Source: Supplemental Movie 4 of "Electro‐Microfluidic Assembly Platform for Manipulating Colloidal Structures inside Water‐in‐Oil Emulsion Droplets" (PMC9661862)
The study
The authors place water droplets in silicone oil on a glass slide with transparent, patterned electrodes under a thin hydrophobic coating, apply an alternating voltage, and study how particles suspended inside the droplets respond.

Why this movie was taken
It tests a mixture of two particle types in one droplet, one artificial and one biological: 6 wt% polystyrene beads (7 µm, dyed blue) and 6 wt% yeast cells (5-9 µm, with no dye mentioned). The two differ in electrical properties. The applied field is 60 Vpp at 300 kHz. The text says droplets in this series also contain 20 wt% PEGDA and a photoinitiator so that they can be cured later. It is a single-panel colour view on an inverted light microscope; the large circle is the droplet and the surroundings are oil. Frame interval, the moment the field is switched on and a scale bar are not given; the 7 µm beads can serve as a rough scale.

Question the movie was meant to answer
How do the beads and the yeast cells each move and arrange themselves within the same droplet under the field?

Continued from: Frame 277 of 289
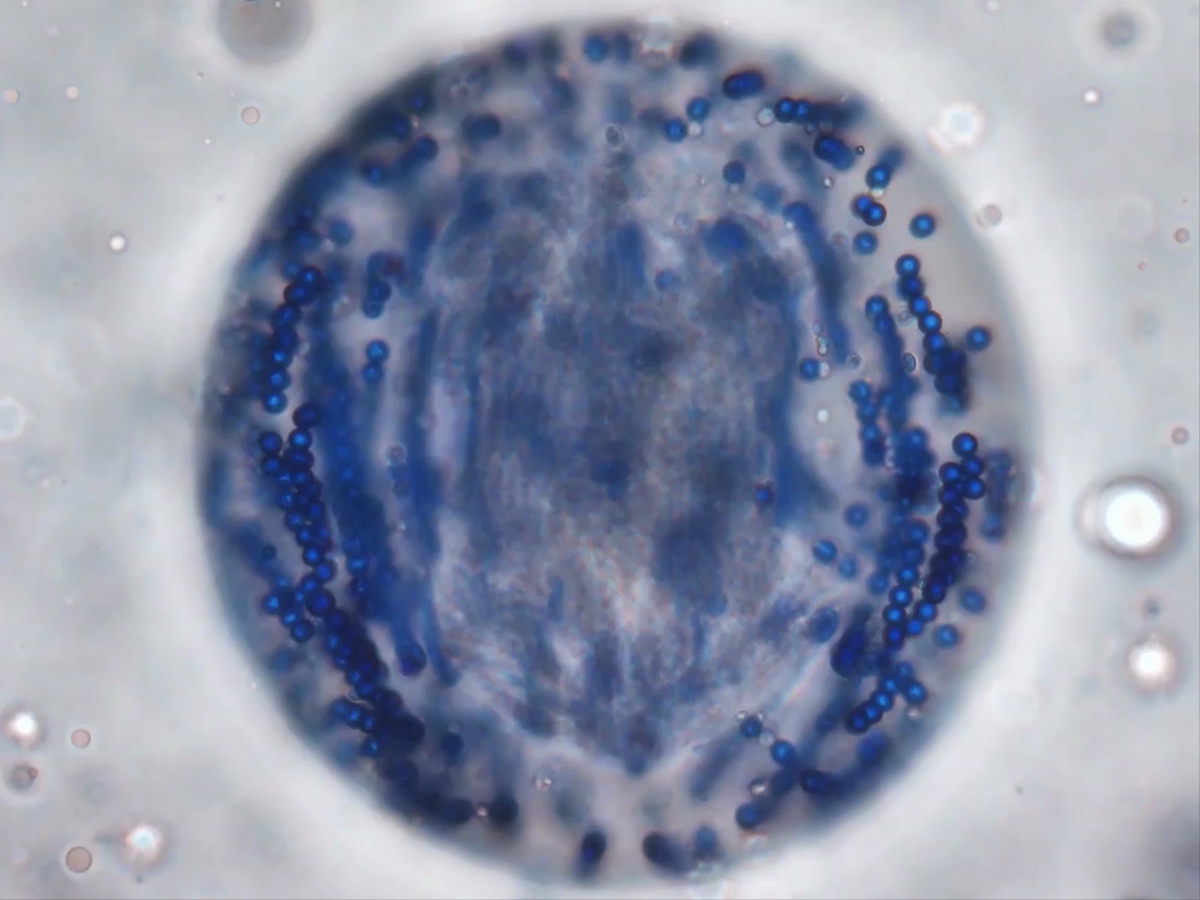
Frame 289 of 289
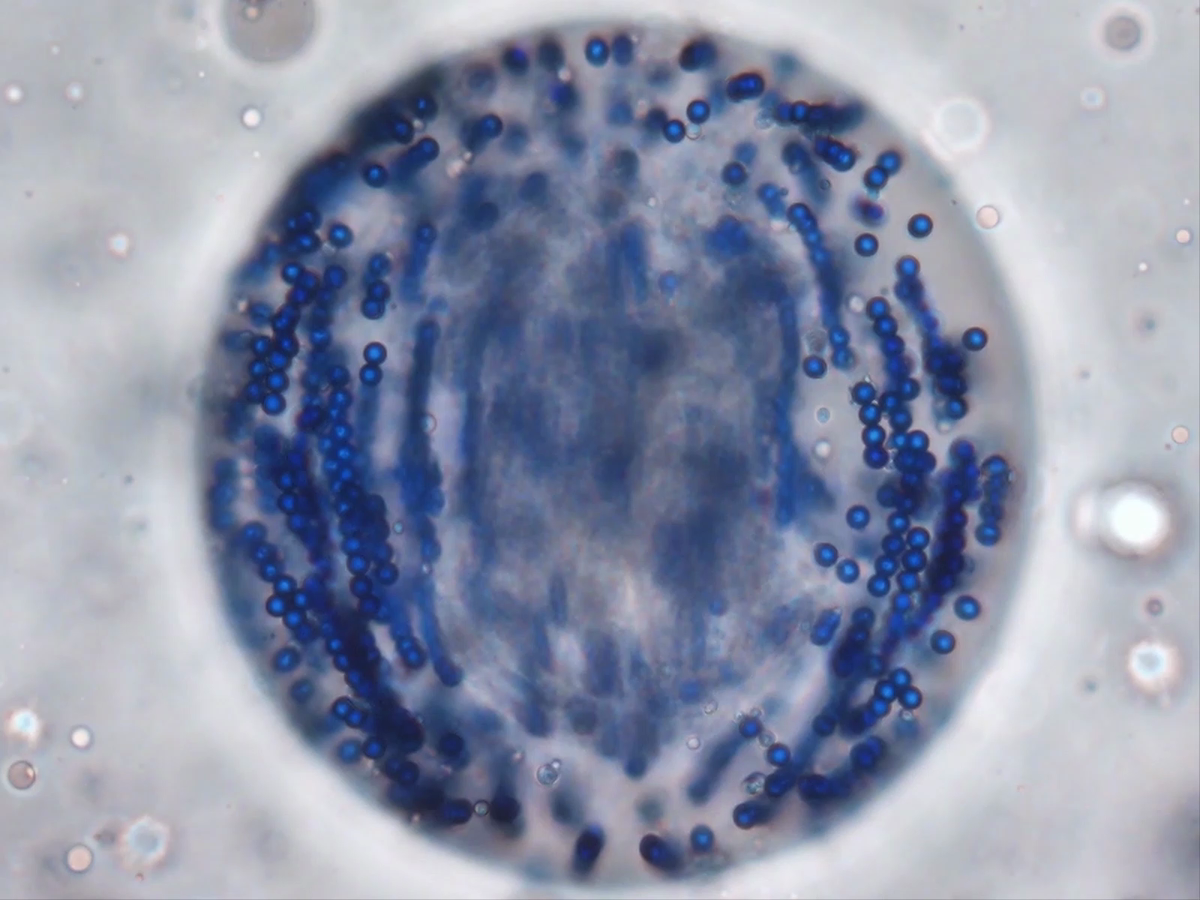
The yeast and beads hold their arrangement to the end, and a further focus change reveals its depth. Bead pairs and rows that can be followed on both flanks keep nearly the same positions while inner strands resolve into touching beads, so these chains were already there. As the inner strands sharpen, some outer ones blur. With focus moving away from the yeast depth, this suggests a curved bead layer arching over the central mass, if the yeast lie near the glass as the small stationary droplets implied. The blurred bead streaks across the centre would be its continuation, so my "largely sorted" reading means separation in depth as well as sideways.

Yeast drawn to strong field while beads are repelled, with each type chaining with its own kind, remains the best explanation. The study's single-type movies at this voltage and frequency agree: beads alone leave the centre for the rim, and yeast alone gather into a striped central mass. Settling and fusion flow may have shaped details. Two clear cells between the mass and the first-fusion-side chains scarcely move, and others remain beside beads, so sorting is nearly stalled but incomplete. Cell viability remains untested.

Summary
Yeast and beads of similar size differ electrically: intact yeast have ion-rich cytoplasm inside an insulating membrane, whereas polystyrene insulates throughout. In other work, fields of hundreds of kilohertz can couple into yeast cytoplasm, drawing cells to strong field while repelling beads, if the medium conducts poorly.

At frame 26 beads already crowded the flanks and a pale, granular centre probably held out-of-focus yeast. Motion began abruptly at frame 34: most beads in focus spread outward and a neighbouring droplet started to approach, so the field was probably switched on then. That droplet fused at frame 58, and brief circulation carried both particle types together until about frame 65. Beads then kept moving outward and formed clearer flank chains by frames 89-121, despite a small fusion at frame 80; another fusion at frame 125 disturbed their lower ends. A focus change during frames 134-157 revealed hundreds of small, clear cells, almost certainly yeast, packed centrally at another depth. Small yeast groups left both flanks and joined this mass by about frame 165, and more stragglers followed through frame 268. By frame 289, refocusing revealed long bead chains flanking, and probably arching over, the yeast. Times are frame numbers because the frame interval is unknown.

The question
Largely answered. Yeast gather into a dense central mass with curved rows at its edges, best seen at frames 178-268; beads move outward and form touching chains along the flanks, clearest at frames 121 and 289. Yeast travelling inward from several sides while nearby bead chains stay put (frames 151-268) support attraction of yeast to strong field and repulsion of beads, with like particles chaining. Two other movies of the study, at the same voltage and frequency, agree: beads alone leave a central disc for the rim, and dispersed yeast alone form a striped central mass. Neither behaviour therefore needs the other particle type. The cause is still inferred: no field map or field-off reversal is shown, the field's start is read only from the sudden motion, most of the yeast mass was out of focus early on, and field-driven flow could contribute. Stray yeast and trapped beads show incomplete sorting.

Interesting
1. Some bead-yeast pairs travel together, and one bead beside a clear cell rose to the yeast mass (frames 178-211). Adhesion could let a cell tow a bead against its own response, but oppositely polarised particles also attract each other side by side, across the field (PMC6190311). Co-movement is clear; its bond is not. Switch the field off to see whether pairs separate, then repeat with non-stick-coated beads.

2. A few clear cells remain among beads to the end. They may be trapped, or dead with leaky membranes; heat-killed yeast gave a much weaker dielectrophoretic response in one study (PMC6928774), and PEGDA or photoinitiator stress is possible. Their persistence is clear, but the cause is a guess. Add a viability dye, compare live and heat-killed yeast, and sweep frequency.

3. Yeast rows at the mass edge are separated by gaps, and a two-cell pair moved inward as a unit and docked by about frame 255. In the yeast-only movie, rows grow from scattered cells once motion begins, so field-induced dipoles probably form them; flocculation or unseparated buds could still hold individual pairs. I am fairly confident of the rows, less of the bond within a pair. Test field-off dispersal, non-flocculating strains and a bud-scar stain.

